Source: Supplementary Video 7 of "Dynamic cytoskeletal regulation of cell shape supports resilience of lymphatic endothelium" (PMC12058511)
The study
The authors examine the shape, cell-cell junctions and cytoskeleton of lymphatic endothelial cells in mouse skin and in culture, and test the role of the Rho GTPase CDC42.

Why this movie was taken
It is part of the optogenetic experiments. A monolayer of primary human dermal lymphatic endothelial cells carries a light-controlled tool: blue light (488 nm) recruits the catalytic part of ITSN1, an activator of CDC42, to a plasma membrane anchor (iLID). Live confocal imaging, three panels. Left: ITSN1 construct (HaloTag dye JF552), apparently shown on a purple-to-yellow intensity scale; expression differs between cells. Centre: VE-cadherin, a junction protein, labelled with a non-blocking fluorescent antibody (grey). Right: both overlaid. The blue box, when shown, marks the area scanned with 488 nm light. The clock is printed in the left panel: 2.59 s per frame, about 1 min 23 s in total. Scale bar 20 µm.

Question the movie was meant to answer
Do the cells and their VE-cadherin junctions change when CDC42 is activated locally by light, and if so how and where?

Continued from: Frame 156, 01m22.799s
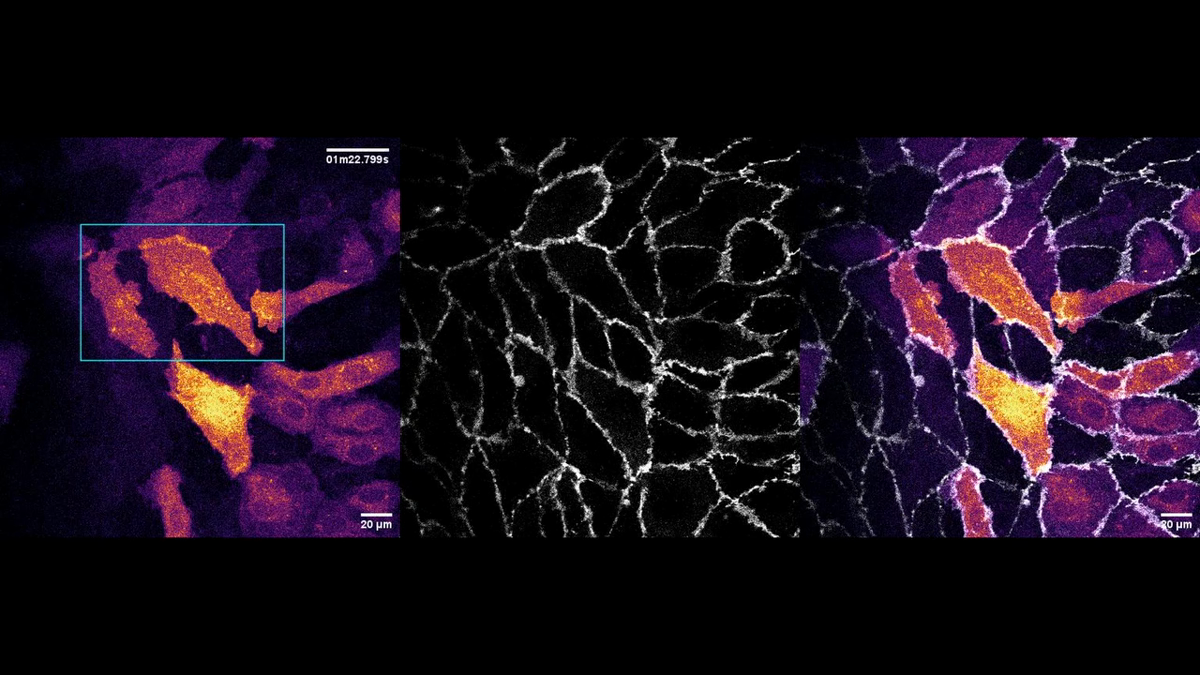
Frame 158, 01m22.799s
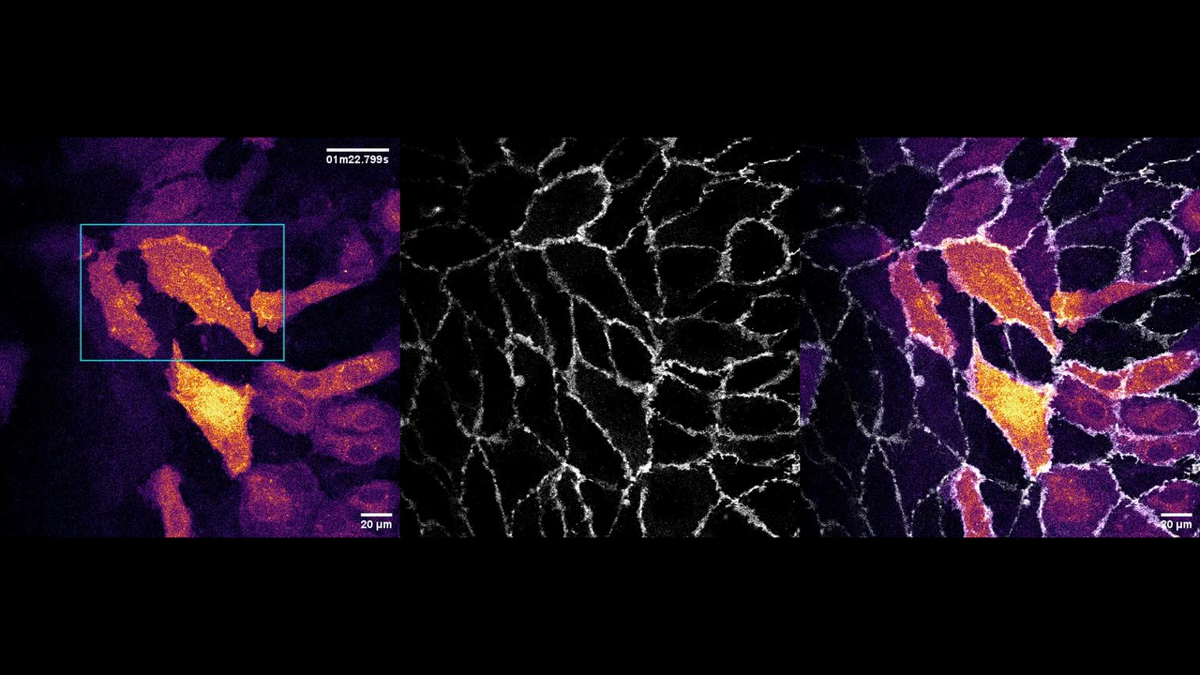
The cells have no new time in which to respond here: the clock still reads 01m22.799s and the same moment is held, so the unchanged lobes and junctions add no evidence that the response is stable.

The held moment does strengthen the case for overlap. The elongated cell straddling the light has, at its lit end, blunt lobes that reach past the VE-cadherin line into a weakly expressing neighbour's territory, and some of the VE-cadherin line seems to run across this ITSN1-rich end rather than around its rim. If CDC42-driven actin were pushing the junction itself outward, VE-cadherin should follow the front. More probably, thin membrane sheets slide over or under the neighbour while the cadherin contact stays behind and holds the cells together, although only a side view could confirm it.

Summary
Lymphatic endothelial cells in a sheet hold together through VE-cadherin, while actin at their edges can push membrane outward. Blue light brings ITSN1 to the plasma membrane, where it should load CDC42 with GTP and promote actin assembly; neither CDC42 activity nor actin is labelled. At 0 s ITSN1 was cytoplasmic and VE-cadherin borders were continuous and jagged. From 7.8 s the lit cells lost their perinuclear pool and nuclear shadow, fitting recruitment, which was near its plateau by about 20 s in the two wholly lit cells. The strongest response came from an elongated cell with only one end lit: ITSN1 there overtook the unlit body by 15 s, the end became a lobed fan by 23 s and grew to about 62 s, and a second lobe formed beside the first after that, while the unlit body stayed smooth. The wholly lit cells put out smaller lobes that grew fastest to about 25 s, then slowly to about 70 s. VE-cadherin borders stayed continuous and nearly stationary, so edges spread while contacts held.

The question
The movie answers most of this. Cells do change: where ITSN1 is recruited they push out blunt lobes, gaining 2 to 6 µm in the wholly lit cells and up to 9 µm at the elongated cell's lit end, clear by 23 s, although some of the earliest gain may be thin membrane becoming visible. Outlines of unlit expressing cells changed little. One lit site did not respond: the brightest cell's narrow tip neither gained ITSN1 nor advanced. VE-cadherin junctions show no visible gaps or thickening through 82.8 s, and borders in the light shift no more than those outside it; lobes pass up to about 8 µm beyond the line, probably overlapping neighbours. Attributing this to CDC42 rests on the tool's design, because there is no activity reporter, catalytically dead ITSN1 control or dark recovery, and crosstalk to Rac1 cannot be excluded. Slower junction remodelling remains untested.

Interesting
First, lobes outrun VE-cadherin, and part of the junction line crosses the ITSN1-rich end of the elongated cell. CDC42 may drive overlap between neighbours without moving their adhesions. I am fairly sure; side views with differently labelled membranes in adjacent cells would test it. In blood endothelial cells, light-recruited ITSN1 strengthened the barrier even with VE-cadherin blocked, with overlap the proposed cause (PMC10393062), so overlap could help seal the sheet here too.

Second, lobes form on separate stretches of edge and at different times, although ITSN1 spreads across the whole lit membrane. Recruitment may permit protrusion while actin supply, tension or adhesion selects the site. The pattern is clear, the cause a guess; imaging actin and a CDC42 sensor while inhibiting Arp2/3 or myosin II would help.

Third, ITSN1 enrichment stays near the light in the elongated cell, reaching about 1.6 times the level of its unlit body, which dims by roughly a quarter or more while other unlit cells do not. Slow membrane diffusion and dark reversion could confine the signal while the lit end draws on a shared cytoplasmic pool. I am fairly sure of both enrichment and depletion; a light-off phase would test the mechanism.

